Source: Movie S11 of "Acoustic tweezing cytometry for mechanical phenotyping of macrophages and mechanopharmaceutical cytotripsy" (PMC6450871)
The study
The authors use ultrasound pulses to push on lipid microbubbles bound to integrins on cultured mouse peritoneal macrophages. They measure the cells' mechanical properties and test how stronger pulses affect cells that have taken up rod-shaped, crystal-like inclusions of the antibiotic clofazimine (CLDIs), isolated from the spleens of drug-fed mice.

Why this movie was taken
It belongs to the stronger-pulse series, which compares control, soluble-drug-treated and CLDI-loaded macrophages with or without a microbubble. Here a CLDI-loaded macrophage has no microbubble attached. Single bright-field panel, no fluorescence; the pink outline marks the CLDI. The label above the image gives time and whether ultrasound (US) is on or off. Stated protocol: ten pulses, one per second, each 500 ms, 1.25 MHz, 0.07 MPa. Printed clock from -1 s to 9.8 s, 109 frames, about 0.1 s apart (the camera recorded at 2000 frames/s). Scale bar 10 µm.

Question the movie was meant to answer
What, if anything, happens to the inclusion and to the cell during ultrasound pulses when no microbubble is attached?

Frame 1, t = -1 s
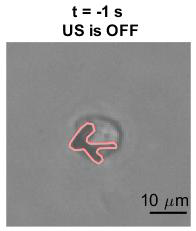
A single peritoneal macrophage is holding a drug inclusion almost as long as the cell is wide. The cell body is roughly 13 µm across, and the outlined CLDI, a branched shape suggesting several joined or overlapping rods, spans most of it and reaches the cell margin on one side. Macrophages engulf such particles by actin-driven phagocytosis. In other work, CLDIs are clofazimine hydrochloride salt crystals held in membrane-bound, lysosome-like compartments, where acid and chloride keep them stable. The membrane, actin cortex and surrounding cytoplasm would normally hold so large and stiff an object in place; bright field shows none of these layers directly.

The experiment asks whether ultrasound alone can disturb this arrangement. A gas microbubble is highly compressible and would pass acoustic force through integrins to the cytoskeleton. Without one, the cell differs little acoustically from the medium, and the wavelength (about 1.2 mm) dwarfs it, so direct force should be small. The crystal, probably denser and stiffer than cytoplasm, might still feel some push, as might the whole cell if the fluid streams.

One second before the pulses, with ultrasound off, the macrophage is rounded with a continuous dark edge where visible and no obvious blebs. This is the baseline for judging any movement, breakage or expulsion of the inclusion; one frame cannot show whether it is already moving.

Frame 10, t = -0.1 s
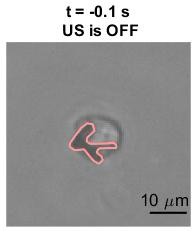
The macrophage and its inclusion stay still through the 0.9 s before the first pulse, with ultrasound off. The dark body of the CLDI keeps its position and orientation inside the cell, and the cell edge keeps its rounded shape without blebbing or spreading. This answers the question left open at the start: the inclusion has no visible motion of its own, at least above a few tenths of a micrometre.

That stillness is expected. Macrophages typically crawl at around a micrometre per minute, so active movement would cover only hundredths of a micrometre in this time. Thermal jiggling of so large a crystal should also be tiny, probably damped further by the surrounding cytoplasm and cytoskeleton.

The medium, however, is not still. A faint spot about 8 to 9 µm from the margin, on the side away from the crystal's broad end, drifts at about 4 µm/s, and a blurred ring near it moves several times faster. Background flow therefore exists without ultrasound, and the cell does not follow it. Cell and crystal give a quiet baseline, but motion of suspended material alone will not prove an ultrasound effect; a change in its speed at a pulse would.

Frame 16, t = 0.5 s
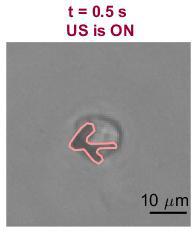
The macrophage and its inclusion ride through the whole first pulse without a visible response, although the medium beside them reacts. From pulse onset to 0.5 s, the dark body of the CLDI neither shifts, rotates nor separates at its branches, and the cell edge keeps its rounded contour with no dent or bleb.

The faint suspended spot that had been drifting at about 4 µm/s speeds up at pulse onset to roughly 30 µm/s and leaves the field by about 0.4 s, moving away from the cell. A broad, strongly blurred ring also sweeps past within the same 0.3 s. The spot's abrupt change suggests acoustic streaming or a direct acoustic push on suspended matter, although one event could be coincidence.

Ultrasound at this pressure and frequency should rock the fluid, cell and crystal together by only several nanometres, too little and too fast to see here. A steady push would show as creep of the soft cell, and none appears. Even at 30 µm/s, drag on a cell this size would be about 4 pN, so net force on the crystal or cell is probably too weak to overcome cytoplasmic drag, cytoskeletal resistance and adhesion. One pulse cannot exclude submicrometre shifts or damage that builds up.

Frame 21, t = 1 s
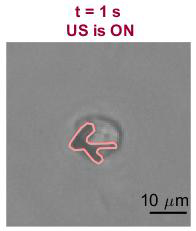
The macrophage and its inclusion show no after-effect of the first pulse and enter the second unchanged. Through the rest period, with ultrasound off from 0.6 to 0.9 s, the CLDI stays in place and the cell margin neither recoils nor rounds up further.

This adds a check that the pulse itself could not give. Had the pulse strained the cytoskeleton or displaced the crystal, a viscoelastic cell would be expected to relax at least partly within tenths of a second once the load was removed. No such relaxation appears, which supports the reading that little force reached the cell, although recoil too small to resolve would be missed.

The frame at 1 s catches only the onset of the second pulse, so it says little about accumulated strain. Slower responses, such as calcium-driven contraction or blebbing from a weakened cortex, usually take seconds or longer and remain possible.

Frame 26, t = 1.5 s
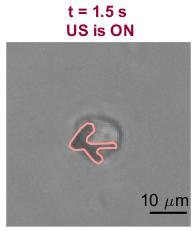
The macrophage and its inclusion come through the second pulse as they did the first, with no visible response. From 1 to 1.5 s the CLDI's dark body keeps its position, orientation and branched form, and the cell margin stays rounded without dents or blebs.

The repeat adds a modest test of accumulation. If the first pulse had loosened the cytoskeleton around the crystal or weakened the cortex, a second equal load might have moved the crystal further or deformed the cell more. Neither happens, so there is no sign of progressive yielding after about a second of total exposure.

A faint blur appears about 20 µm away at the field edge from about 1.2 s. It may be out-of-focus material drifting in the medium, but it is too indistinct to show streaming. If fluid is moving there, it does not visibly drag the cell. Changes below the optical resolution, and slower injury, remain untested.

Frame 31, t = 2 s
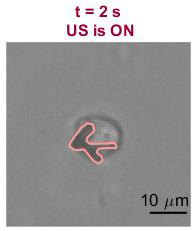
The macrophage again shows no after-effect: through the second rest period, with ultrasound off from 1.6 to 1.9 s, its margin neither recoils nor blebs and the CLDI keeps its place and branched form. Two load-and-release cycles have now left no visible elastic rebound or residual displacement, so there is still no sign that the crystal is working loose in the cytoplasm.

The blur at the field edge is now clearer and does drift, by roughly 2 to 3 µm over this half second, and it keeps moving while ultrasound is off. It is probably out-of-focus material suspended above the cell. Motion during the rest points to background convection or settling, although streaming in a deep chamber could also coast on after a pulse. The macrophage does not follow it, as expected for a cell attached to the dish, where such slow flow would exert very little drag.

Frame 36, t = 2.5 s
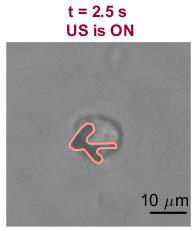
The macrophage and its inclusion sit through the third pulse without a visible response, as in the first two. From 2 to 2.5 s the CLDI's dark body keeps its place, angle and branched form, and the cell margin neither dents nor blebs. After about 1.5 s of total exposure there is still no sign of the cytoplasm yielding around the crystal.

The out-of-focus material keeps drifting, moving about 2.5 µm sideways and slightly toward the cell. That is about the same speed as in the preceding rest, so here the pulse does not visibly accelerate it, unlike the spot that shot away at the first pulse. Background flow may dominate at this object's position or height, or streaming that decays slowly between pulses may look steady. At about 5 µm/s, flow past a cell this size would exert only about a piconewton of drag, far below the nanonewton forces that adherent cells typically withstand in other work.

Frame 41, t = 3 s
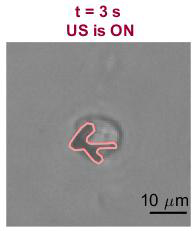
The macrophage and its inclusion come out of the third pulse unchanged. With ultrasound off from 2.6 to 2.9 s, the cell margin neither recoils nor blebs, and the CLDI keeps its angle, branches and contact with the cell edge. Three load-and-release cycles have left no visible offset, so the cytoplasm and cytoskeleton around the crystal show no sign of cumulative softening. The frame at 3 s only catches the start of the fourth pulse.

The suspended material keeps drifting, by about 2.3 µm, partly toward the cell. Most of its sideways movement comes early in the rest, which could mean that pulse-driven streaming is dying away, although its blurred edges make that slowing uncertain. A background flow clearly continues with ultrasound off; whether the pulses add to it here stays open. Either way, the macrophage does not follow it, consistent with adhesion easily resisting such weak drag.

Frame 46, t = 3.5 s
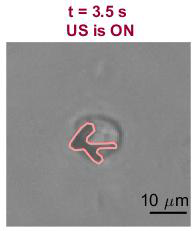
The macrophage and its inclusion pass through the fourth pulse without a visible response. From 3 to 3.5 s the CLDI's dark body keeps its angle, branches and place against the cell edge, and the margin neither dents nor blebs. After about 2 s of total exposure, the cytoplasm and cytoskeleton around the crystal still show no visible creep.

The medium is far busier. A broad, very blurred ring sweeps right across the field, over the cell, between about 3.1 and 3.3 s, covering roughly 35 to 40 µm in 0.2 s. It is probably a particle or free bubble far above the focal plane, carried by flow or pushed by the sound; its passage changes neither the cell edge nor the crystal. The nearer suspended material drifts about 3 µm, sideways and toward the cell, compared with 2.3 µm in the preceding rest, which gives modest support to a streaming contribution. A group of dark particles is also entering at the field edge on the opposite side.

Even at 6 µm/s, drag from the slower drift should stay near a piconewton, and the cell does not follow it, as expected if adhesion readily resists that load.

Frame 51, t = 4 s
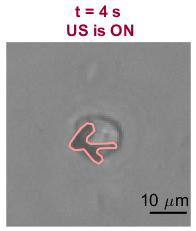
The macrophage and its inclusion come out of the fourth pulse with no visible after-effect. With ultrasound off from 3.6 to 3.9 s, the CLDI's dark body keeps its place against the cell edge and the margin neither recoils nor blebs. Four load-and-release cycles have left no visible offset, so the cytoplasm and cytoskeleton around the crystal show no sign of fatigue. The frame at 4 s only catches the start of the fifth pulse.

The suspended material moves about 2 µm sideways and slightly toward the cell, slower than during the fourth pulse, with most of the movement apparently early in the rest. A similar early slowing was suspected in the previous rest, so streaming that fades after each pulse gains a little support. Frame-to-frame scatter in so blurred an object is nearly as large as the steps, and background flow remains possible. The macrophage still does not follow, probably because its adhesion easily resists this weak drag.

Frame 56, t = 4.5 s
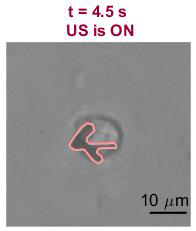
The macrophage and its inclusion stay put through the fifth pulse. From 4 to 4.5 s the CLDI's dark body does not slide, turn or come apart at its branches, and the cell margin neither dents nor blebs. With about 2.5 s of total exposure, half the planned dose, the cytoplasm around the crystal shows no visible yielding.

The suspended material moves about 4 µm, sideways and toward the cell, roughly twice its travel in the preceding rest. The dark particles entering on the opposite side of the cell do the same in parallel: they advance about 1.2 to 1.5 µm, against roughly 0.7 µm in that rest, and gain speed as the pulse goes on. Two objects on either side of the cell speeding up together makes streaming added to a background flow more plausible than a tracking error. The sound then probably moves fluid in the chamber while the macrophage stays in place, as expected when a drag of about a piconewton acts on an adherent cell. The particles are slower and sharper, so they may lie nearer the dish, where flow is weaker.

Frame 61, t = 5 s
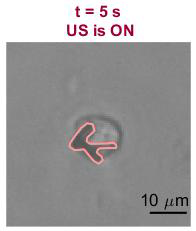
The macrophage and its inclusion rest unchanged after the fifth pulse. With ultrasound off from 4.6 to 4.9 s, the margin neither recoils nor blebs, and the CLDI's dark body keeps its angle and its contact with the cell edge. Halfway through the dose, the cell shows neither elastic rebound nor lasting offset. The sixth pulse has only just begun at 5 s.

The suspended material drifts about 2.3 µm, slowing to about half its speed late in the rest without stopping. The dark particles on the other side of the cell slow in step, covering about 0.6 µm, half their travel during the pulse. This parallel slowing shifts the balance toward pulse-driven streaming on top of a steady background flow. Streaming over several hundred micrometres of water would be expected to die away by viscosity within tenths of a second, whereas a direct acoustic push on the particles would stop almost at once. If so, the pulses stir the medium while the attached macrophage, probably held by adhesions far stronger than this drag, stays put.

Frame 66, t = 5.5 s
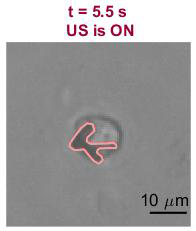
The macrophage and its inclusion withstand the sixth pulse as they did the others, after about 3 s of total exposure. From 5 to 5.5 s the CLDI's dark body keeps its angle, branches and contact with the cell edge, and the margin neither dents nor blebs, so the cytoplasm around the crystal shows no visible creep.

The surrounding medium does respond. The suspended material drifts about 3.3 µm, partly toward the cell, but only about 0.9 µm of that falls in the first 0.2 s. The dark particles on the opposite side cover about 1.1 to 1.3 µm, twice their travel in the preceding rest, and they too start slowly and reach about 2.5 µm/s from the third tenth of a second. A slow start complements the gradual slowing seen during rests. It fits streaming that takes tenths of a second to build up and die away, whereas a direct acoustic push would act almost at once. Even at the late speed of roughly 8 to 9 µm/s, drag on the macrophage should be only a piconewton or so, so its stillness is expected if it is attached and does not test how strongly it adheres.

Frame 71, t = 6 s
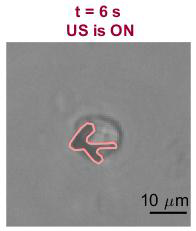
The macrophage and its inclusion come out of the sixth pulse unchanged. With ultrasound off from 5.6 to 5.9 s, the CLDI keeps its angle, branches and contact with the cell edge, and the margin neither recoils nor blebs. Six load-and-release cycles have left no visible rebound or offset in the cytoplasm around the crystal. The seventh pulse is only starting at 6 s.

The medium slows again. The suspended material drifts about 2.2 µm, now heading more toward the cell, with no clear early slowing of its own because its position scatters by about a quarter of a micrometre. The sharper dark particles on the other side of the cell are the better gauge: they cover only about 0.4 µm, a third of their travel during the pulse, and most of that falls in the first 0.2 s. Fading streaming fits this well. The remaining slow drift is probably the background flow that was present before the first pulse. The macrophage follows neither.

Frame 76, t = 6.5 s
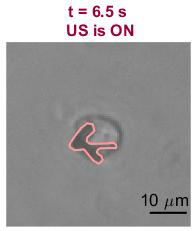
The macrophage and its inclusion sit through the seventh pulse unchanged. From 6 to 6.5 s, the CLDI's dark body keeps its branches, angle and contact with the cell edge, and the margin neither dents nor blebs. About 3.5 s of total exposure has produced no visible creep, so there is still no sign of the cytoplasm yielding around the crystal.

The suspended material beside the crystal's broad end drifts about 2.6 µm, only a little more than in the preceding rest. The dark particles on the opposite side respond more clearly: they advance about 1.2 µm toward the cell, nearly three times their travel in that rest, again starting slowly and peaking late in the pulse. The repeated rise and fall strengthens the case that each pulse adds streaming to a steady background flow, felt unequally at different places or heights. The macrophage follows neither object, as expected for an attached cell under drag of a piconewton or less.

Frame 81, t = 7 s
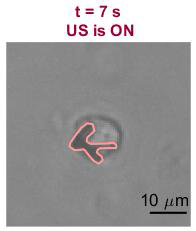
The macrophage and its inclusion come out of the seventh pulse unchanged. With ultrasound off from 6.6 to 6.9 s, the CLDI's dark body keeps its branches, angle and contact with the cell edge, and the margin neither recoils nor blebs. Seven load-and-release cycles have therefore left no visible rebound or offset in the cytoplasm around the crystal. The eighth pulse is only starting at 7 s.

The medium slows but does not stop. The spot near the crystal's broad end keeps drifting, by about 2 µm at a mean 3 to 4 µm/s, slower than in any interval so far since it entered. The dark particles on the other side cover only about 0.4 µm, mostly at the start of the rest, so the drop after the pulse repeats. A larger pale patch, in view at the field edge from about the end of the pulse, comes further in to about 15 to 17 µm from the cell. It is probably out-of-focus material carried in by the background flow.

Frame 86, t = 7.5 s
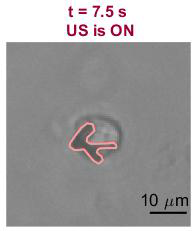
The macrophage and its inclusion sit through the eighth pulse unchanged. From 7 to 7.5 s the CLDI's dark body keeps its branches, angle and contact with the cell edge, and the margin neither dents nor blebs. After about 4 s of total exposure, the cytoplasm around the crystal still shows no visible creep.

The surrounding medium speeds up once more. The pale patch becomes broader and clearer and drifts roughly 4 to 5 µm, sideways and toward the cell, though it is too diffuse for its timing to be firm. The smaller spot beside the cell moves about 2 µm along the cell's side at about 5 µm/s, and the dark particles opposite advance about 1.2 µm, three times their travel in the preceding rest. Different speeds probably reflect different heights, with slower flow nearer the dish. The macrophage stays put, so the drift is evidence of moving fluid, not of force reaching the inclusion.

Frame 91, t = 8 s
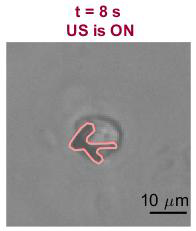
The macrophage and its inclusion come out of the eighth pulse unchanged. With ultrasound off from 7.6 to 7.9 s, the CLDI's dark body keeps its branches, angle and contact with the cell edge, and the margin neither recoils nor blebs. The cytoplasm and cytoskeleton around the crystal show no visible rebound or lasting offset after eight cycles. The ninth pulse is only starting at 8 s.

The medium keeps moving. The pale patch travels roughly 6 to 8 µm toward the cell, at about 12 µm/s, with no slowing that its diffuse edges would let one see. The small spot beside the cell moves almost 3 µm the same way. The dark particles on the opposite side, the sharpest tracers in view, fall back to about 0.6 µm, half their travel during the pulse. The patch probably rides a faster background flow higher in the chamber, while the streaming part again fades with the sound. At about 12 µm/s, drag on the macrophage would be only about 2 pN, so its stillness is expected if it is attached.

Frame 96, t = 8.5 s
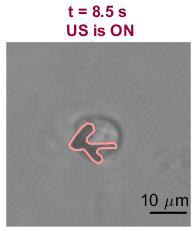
The macrophage and its inclusion sit through the ninth pulse unchanged. After about 4.5 s of total exposure, the CLDI's dark body keeps its branches, angle and contact with the cell edge, so the cytoplasm around it still shows no visible creep.

A faint halo now lies against the cell margin, but it is probably not a bleb or lifted membrane. The pale patch arrives from outside, closing on the cell by roughly 5 to 7 µm as a ring about 5 to 6 µm wide, while the dark cell edge stays in place beneath or beside it. It is most likely out-of-focus material passing above or beside the macrophage, and its overlap slightly softens the view of that edge.

The smaller spot beside the cell drifts about 1.8 µm the same way, no faster than in the preceding rest. The dark particles opposite again double their travel, to about 1.2 µm, so the pulse still drives the fluid there, and the cell does not follow.

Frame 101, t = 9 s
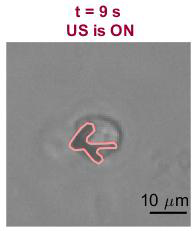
The macrophage and its inclusion come out of the ninth pulse unchanged. With ultrasound off from 8.6 to 8.9 s, the CLDI's dark body keeps its branches, angle and contact with the cell edge, and the margin does not recoil. The cytoplasm around the crystal shows no visible rebound or lasting offset after nine cycles. The tenth and last pulse is only starting at 9 s.

The ring of out-of-focus material leaves the corner of the cell and slides along its side, travelling roughly 9 to 11 µm to lie just outside the crystal's broad end, while the dark edge stays put. A bleb would push the edge outward and remain joined to it, so passing material is the better reading.

There it overtakes the smaller spot that has been drifting past the cell for several seconds. The two images overlap about 5 µm outside the margin and look like one brighter, more compact spot. Both came from outside the cell, so this is not a released vesicle or crystal fragment. The ring is fast although ultrasound is off, while the dark particles opposite slow again to about 0.8 µm.

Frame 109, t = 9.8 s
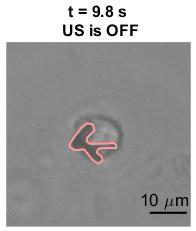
The macrophage keeps its inclusion through the tenth pulse and the final 0.2 to 0.3 s of recovery. The CLDI's dark body does not shift, turn or break at its branches, and the margin shows no bleb, tear or recoil. After about 5 s of total exposure, ultrasound without a bubble has not visibly displaced the crystal or deformed the cell. Submicrometre strain, and membrane injury or signalling that develops later, remain untested.

The medium moves much more. The out-of-focus ring separates from the small spot it had overtaken and travels roughly 11 to 12 µm away from the cell between 9.3 and 9.8 s, while the spot moves less than 2 µm. Both drifted in from outside, so neither is released cell contents. The dark particles on the opposite side move about 1.3 µm during the pulse and only 0.3 to 0.4 µm in the 0.3 s after it, speeding up and slowing over tenths of a second as in earlier pulses. Streaming on top of a background flow is therefore well supported. Drag on the macrophage would still be only about 3 to 5 pN, so its stillness is expected if attached.

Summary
A peritoneal macrophage about 13 µm across holds a branched clofazimine crystal nearly as long as the cell is wide. Membrane, actin cortex and cytoplasm probably hold it in place, though bright field shows none of these directly. From -1 to -0.1 s, with ultrasound off, cell and crystal are still. Ten pulses follow between 0 and about 9.5 s, roughly 5 s of total exposure. During them the crystal's dark body does not visibly shift, turn or break, and the cell margin does not dent or bleb. The rests show no recoil or accumulating offset, through the end at 9.8 s; the cell's position changes by less than about 0.1 µm. Without a compressible bubble coupled to integrins, little force probably reaches the cytoskeleton.

The medium does respond. Suspended material drifts even before the first pulse, and the pulses add to this: a spot beside the cell jumps from about 4 to 30 µm/s at the first onset, and dark particles approaching from 4.5 s travel roughly 1.2 µm in each pulse but 0.4–0.8 µm in each rest. A ring of out-of-focus material arrives from outside, passes the cell near 8.5–9 s and leaves by 9.8 s. Estimated drag on the macrophage is only piconewtons, so its stillness is expected if attached.

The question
Nothing visible happens to the inclusion or the macrophage. The frames at -1, 2, 4.5, 7 and 9.8 s show the same crystal body and cell margin, and the pulse and rest frames between them agree. The movie answers clearly for gross displacement, breakage, expulsion and blebbing in this one cell, and only partly for the wider question. Small internal strain, small membrane pores, signalling and delayed death would be missed, since recording ends about 0.3 s after the last pulse. The drawn outline is fixed and is not evidence; the crystal's own dark body is. In the paper's matching movie of a CLDI-loaded cell with a bubble, bubble and crystal are thrown out of place within 0.1 s of the first pulse and the crystal later turns well away from its outline, so such motion would have been seen here. That contrast points to the bubble as the force transmitter, although it compares one cell with one cell. In other work, radiation force on bubbles far exceeds that on cells or fluid (PMC10590420).

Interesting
1. The crystal reaches the cell margin with no visible protrusion or leakage. The membrane and cortex may fully wrap its end, or the crystal may lie at another height. I am unsure which; confocal imaging of membrane, actin and a lysosomal marker would tell.

2. The inclusion is branched, although CLDIs are described as rod-shaped and single ones in mouse tissue averaged about 6 µm long after 8 weeks of feeding (PMC3469554). Several rods may have been engulfed together, gathered into one compartment, or merely overlap in projection; isolated CLDIs can also become irregular and grow outside cells (PMC3469554). Overlap or clustering seems likely, but I cannot choose between them. Electron tomography, or time-lapse imaging during uptake with a phagosome marker, could separate these.

3. The particles near the cell speed up over about 0.2–0.3 s in each pulse and slow over a similar time afterwards, while the cell stays still. This fits acoustic streaming on top of a background flow better than a direct push on the particles, which should start and stop at once. Streaming may thus deliver weak, pulsed shear to cells without bubbles. Tracer beads at known heights, with and without ultrasound, would measure it, and calcium imaging would test whether macrophages sense it.

